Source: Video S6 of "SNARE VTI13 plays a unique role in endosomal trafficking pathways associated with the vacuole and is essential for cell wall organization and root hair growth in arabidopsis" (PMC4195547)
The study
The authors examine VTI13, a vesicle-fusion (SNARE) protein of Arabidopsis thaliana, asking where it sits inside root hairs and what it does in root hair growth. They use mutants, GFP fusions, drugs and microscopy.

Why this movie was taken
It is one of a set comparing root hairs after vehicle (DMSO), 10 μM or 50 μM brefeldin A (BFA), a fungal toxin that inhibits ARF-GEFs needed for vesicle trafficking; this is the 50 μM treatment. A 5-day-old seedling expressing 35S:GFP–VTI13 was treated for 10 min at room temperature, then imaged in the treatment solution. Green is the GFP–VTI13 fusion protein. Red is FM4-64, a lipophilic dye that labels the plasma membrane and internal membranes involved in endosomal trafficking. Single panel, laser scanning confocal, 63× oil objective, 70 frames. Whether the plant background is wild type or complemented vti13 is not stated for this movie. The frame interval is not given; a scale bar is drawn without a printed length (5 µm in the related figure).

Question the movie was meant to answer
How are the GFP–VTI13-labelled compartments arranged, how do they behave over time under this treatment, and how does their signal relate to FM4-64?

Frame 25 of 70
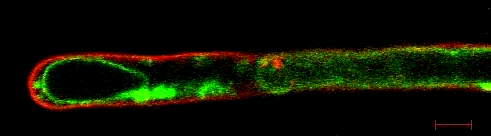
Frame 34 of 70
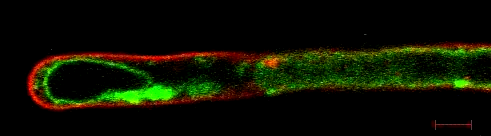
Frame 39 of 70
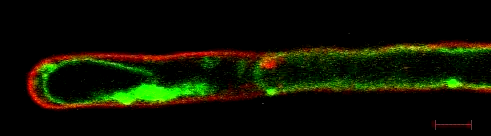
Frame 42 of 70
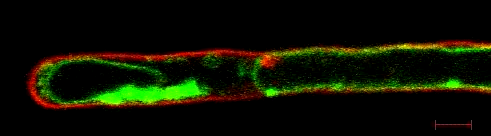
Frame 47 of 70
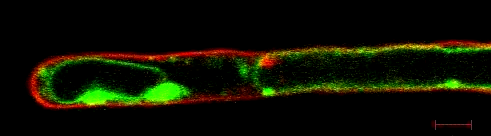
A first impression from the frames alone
A large VTI13 membrane mass travels to a non-growing apex along one flank, splitting into two linked mounds. Seen: after an early rearward drift, the mass moves forward over many frames and its front ends about two scale bars nearer the tip. It becomes two mounds joined by a thin cortical strip, stays on the same flank and slows near the dome. The tip does not advance. Known: BFA usually makes compact aggregates in root cells, and tipward transport in root hairs is normally coupled to growth. Inference: bulk membrane transport persists although secretion-driven growth is absent, and the persistent strip suggests one deformable body on a cortical track. Focal shifts at 38–39, 41–42 and 66–67 affect apparent size, but gradual motion between them remains.

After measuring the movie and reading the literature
Swollen membrane clumps still move toward hair tip
In one root hair treated with a trafficking inhibitor, bright membrane clumps that the paper calls 'less mobile' slide about 11 micrometres along one side to the tip of a hair that does not lengthen, probably as ordinary cytoplasmic movement of clumps that were already separate lobes.

The tests that would settle mechanism here cannot be run: there is no z-stack, actin label, photobleaching or frame interval, and only one hair at 50 µM brefeldin A. What follows is one mass in one hair.

In that hair, very bright GFP-VTI13 clumps lie between the wall and an apical vacuole. Their leading edge drifts back until about frame 16, then advances from x=135 at frame 22 to x=52 at frame 70: 83 pixels, 2.3 scale bars, about 11 µm if the bar is 5 µm. Walls stay within 3 pixels and the tip does not advance. Three focus changes occur, but the fastest advance, frames 42-52, lies between them. The travel is real.

The splitting is not what it seems. The mass has two lobes in frame 1. They separate at 13-15; the rear one moves back, dims and returns abruptly at a refocus. Three domains at frame 43 become two mounds. The linking strip is as bright as tonoplast or brighter, so it does not prove one body; saturation and the single plane mean it cannot be ruled out either.

Is the movement part of general streaming? Before the refocus, the rear lobe moves with a spot 35 µm behind on the same flank (r=0.89) and opposite to a ring on the other flank (r=-0.87). Opposite motion speaks against a simple drift. But a shift test gives p=0.11, the correlation falls to 0.67 without edge frames, and a second upper spot shows none. Ordinary cytoplasmic transport remains the best reading, at about 0.6; passive displacement by the vacuole is a live rival. Actin as the motor is inferred from the paper's latrunculin result.

The contrast with growth is weak: the DMSO and 10 µM tips do not advance either. None of five other movies has such a travelling mass, but large VTI13 masses also occur under latrunculin B without brefeldin A.

The paper already shows this mass: Fig. 5C matches frame 1, with an arrow. It calls the compartments swollen, less mobile and slow-moving. Only the net tipward distance, reversal and lobe rearrangement are missing from what I read. Transport under 50 µM brefeldin A is known for lipid droplets in pollen tubes and bidirectional movement in root hairs. This qualifies 'less mobile' for one hair; it is a modest new case.

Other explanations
1. One deformable body stretched along a dedicated cortical track (first reader), about 0.15. For: the strip persists at or above tonoplast level. Against: bilobed at the start, lobes separate at 13-15, three domains before two mounds. Lobes could still join out of plane; saturation and the single plane prevent exclusion.
2. Vacuole reshaping displaces cytoplasm passively, about 0.15. For: the apical vacuole's rear edge shifts from x about 150 to 170 and its lumen is indented as the mound passes; return flow on the other flank would fit too. Against: does not readily explain the similar excursion 35 µm behind. Order of cause not resolved.
3. Static mass brought into section by drift or tilt, about 0.1 for the whole displacement. For: focus steps and the right-hand vacuole changing from surface to medial view. Against: smooth 35 px advance at 42-52 with fixed walls; opposite-flank ring moving the other way. Focus does explain much of the size change.
Identity not separable: BFA-aggregated TGN, 35S-overexpression membranes, or ER/nucleus-rich cytoplasm.

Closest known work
NEAREST: PMC4195547 (source; passages opened): the same mass, called slow-moving. Left as new: only the measured net tipward 11 µm, the reversal and the lobe rearrangement, in one hair.
PMC10346980 (opened): 50 µM BFA for 15 min leaves lipid-droplet speed in Arabidopsis pollen tubes unchanged (0.20 vs 0.22 µm/s); actin/myosin drugs slow it. Same: organelle transport persists under BFA in a tip-growing cell. Differs: cell, organelle, drug washed out.
PMC3953408 (opened): bidirectional mitochondrial movement and turnaround along actin in root hairs. Differs: no BFA.
PMC3792037 (opened): latrunculin B brings vacuoles to the root-hair apex and XIK aggregates. Differs: drug and marker.
PMC4180857 (opened): 50 µM BFA gathers RabA1d into BFA compartments; no tipward aggregate travel in passages read.
PMC4411111 (abstract only): vacuolar bulbs; a lead for identity.

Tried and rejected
Stage drift or growth as cause: rejected. Focus steps as the whole cause: rejected for displacement, accepted for much of the size change and the rear lobe's loss and return. Whole-cell coordinated streaming: suggestive but not significant. 'Less mobile' by image autocorrelation: uninformative; at lag 8 frames S6 mass region 0.80, S4 puncta 0.84, S5 tip 0.91, so S6 is not more stable per frame, but intervals and textures are unmatched (my first report misread these values). Non-growth as a BFA effect: not supported; the DMSO tip (S4) stays at 18-21 px and the 10 µM tip (S5) moves back 19 to 23 px; green extent in S1-S3 changes by only a few pixels at the tip side, a crude measure. FM4-64 in the mass: weak red (38-55 of 255) not separable from bleed-through.

